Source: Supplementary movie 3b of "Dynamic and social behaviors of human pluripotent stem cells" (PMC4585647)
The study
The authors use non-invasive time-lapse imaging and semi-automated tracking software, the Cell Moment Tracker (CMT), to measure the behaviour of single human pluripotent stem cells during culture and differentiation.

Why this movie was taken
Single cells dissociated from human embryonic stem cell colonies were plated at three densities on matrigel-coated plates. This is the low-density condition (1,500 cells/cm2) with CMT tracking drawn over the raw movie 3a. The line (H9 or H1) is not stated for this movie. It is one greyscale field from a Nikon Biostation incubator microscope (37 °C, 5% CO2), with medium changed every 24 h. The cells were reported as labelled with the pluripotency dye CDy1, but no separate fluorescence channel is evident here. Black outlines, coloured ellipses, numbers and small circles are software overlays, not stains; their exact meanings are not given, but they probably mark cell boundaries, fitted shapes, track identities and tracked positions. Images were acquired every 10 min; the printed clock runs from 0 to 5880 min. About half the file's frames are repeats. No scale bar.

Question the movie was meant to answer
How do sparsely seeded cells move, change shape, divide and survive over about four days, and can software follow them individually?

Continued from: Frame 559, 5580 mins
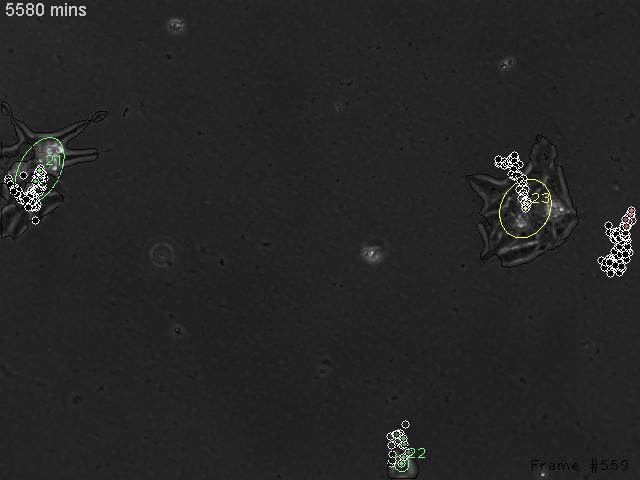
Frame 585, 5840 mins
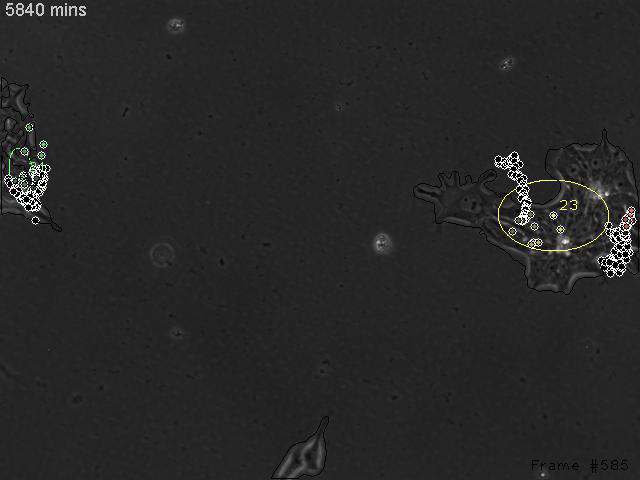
The joined colony enlarges, and the printed clock almost certainly stops matching real time. Until 5760 min it changes gradually, with roughly twenty nuclei around two clumps of debris and a lengthening arm. From 5770 every frame differs as much as frames about 90-120 min apart did before, and the same jump appears in cell 21's group and in cell 22. A longer interval between images explains this better than sudden speed, so the last steps probably span hours. By 5840 the area has more than doubled and runs into the field edge; growth by further division, with more spreading per cell, is the likely cause, though cells beyond the edge may have joined.

At the tip of the long arm a single large cell with one nucleus and dark nucleoli emerges at 5800-5840, fringed with finger-like protrusions and tied to the sheet by a bridge of stretched cells. It is crawling outward while still attached.

Cell 21's group loses sight of its bright mass after 5770 and spreads as a sheet. A spindle cell, possibly cell 22, flattens at the field edge at 5820, is a bright ring at 5830 and shows two lobes at 5840, suggesting it has just divided.

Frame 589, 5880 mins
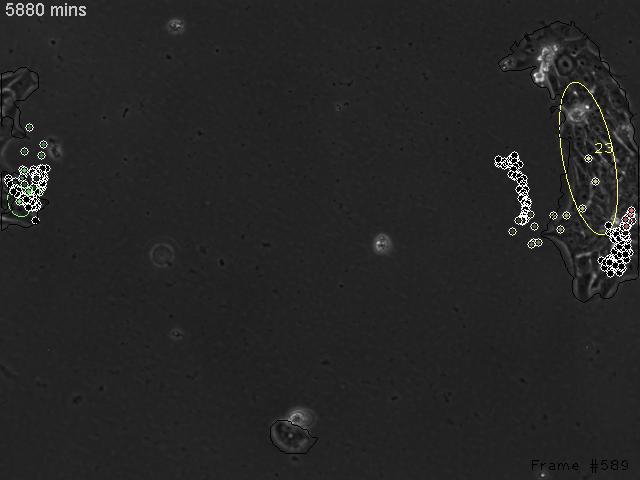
Object 23 behaves as one colony of several dozen cells that reshapes together. Nuclei with dark nucleoli and bright cell borders fill the sheet. The outlying large cell swings back on its bridge through 5860 min and joins the main sheet by 5870, and by 5880 the colony is stretched along the field edge with rows of elongated cells at its waist. Cadherin-linked myosin tension probably gathers the outlier while free-edge protrusion carries the sheet. Most of its cells probably descend from cell 2 and the newcomers, with cells from beyond the edge possible. Images still change as much as ones an hour or two apart did before, so rates cannot be taken from the clock. A cluster of bright blebs appears on the advancing tip at 5880, probably a dying or rounding cell; the older loose body lies beside it, still separate.

The spindle cell's division is supported: two flattened cells, each with a nucleus, are joined by bright dots at 5850-5860. By 5870 one has rounded into a bright ring, and at 5880 it sits against a granular partner, so at least one daughter may be failing.

The margin of cell 21's group retreats, leaving a granular rounded body that was inside its edge at 5860-5870, probably an extruded dead cell.

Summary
Isolated human embryonic stem cells survive by gripping the matrix and crawling, probably through integrin adhesion, Rac-driven protrusion and myosin contraction; no molecule is visible here. Early on, fates diverge: cell 3 rounds up at 200 min and cell 4 at 380, both without recovery, cell 6 divides at about 750, and cell 2 crawls alone until it divides at 1090-1190 (rounding, a probable metaphase plate, two daughters). Its progeny stay together: two cells until about 2720, four by 2900, seven or eight by 4100-4150, and eight to ten by 4730. The group moves little, because its members pull in different directions, and it compacts as a unit at 3640-3840 before spreading again. Cell 12 shows the clearest persistent run (about 3450-3800), after a tether to a neighbour breaks. Cell 11 attaches from a rounded state (2600-2900), then dies from about 3320.

Two newcomers carrying a clump of debris touch cell 2's colony at about 4980 min and merge with it by 5170, so the later colony is no longer a pure clone. Another colony grows at the opposite edge under label 21. After 5760 min each frame changes as much as 90-120 min of earlier movie, so the acquisition interval probably lengthened; the colony more than doubles in area.

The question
The movie answers it well for one lineage. Motility and shape change are clear: single cells switch between broad, multi-armed and spindle forms, and their tracks bend and double back. Division is seen directly in cells 6 and 2 and in cell 2's progeny, with about 26 hours between the lineage's first and second divisions; later rounds are inferred from cell counts. Survival is mixed, and rounding alone is ambiguous: it led to daughters in cells 2 and 6, to granular remnants in cells 3, 4 and 11, and to respreading in a newcomer (4950-5000). Software follows separated single cells well, but it keeps one label on a dividing family, so track 2 becomes a colony track without recording any birth. It also relabels cells at edges, merges touching groups (object 23), and records the field shift near 2570 as movement. One field cannot give rates.

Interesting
1. Cell 2's lineage doubles in about 26 hours at first, then goes from four to seven or eight cells within roughly 15-22 hours. Contact between sisters could speed the cycle, or early delay could reflect dissociation stress. Other work links contact to more division and survival in these cells [PMC4110749]. Confidence is high for the first divisions, moderate for the shortening. Test with FUCCI and many lineages, alone versus in contact.

2. The four-cell group loses about a third of its area and its visible borders at 3640-3840 min, then reopens with about twice as many cells. Near-synchronous mitosis or cadherin-linked contraction could explain this. Confidence is high for the compaction, low for the cause. Test with a histone reporter, E-cadherin imaging and myosin inhibition.

3. The newcomers' leader extends toward the colony for hours before contact, and the groups then merge. This could be attraction or chance; single cells and pairs have been described as diffusive random walkers [PMC5428844]. Confidence is high for merging, low for attraction. Even sparse seeding thus failed to keep this colony clonal. Test with many encounters against random-walk models and with differently labelled founders.

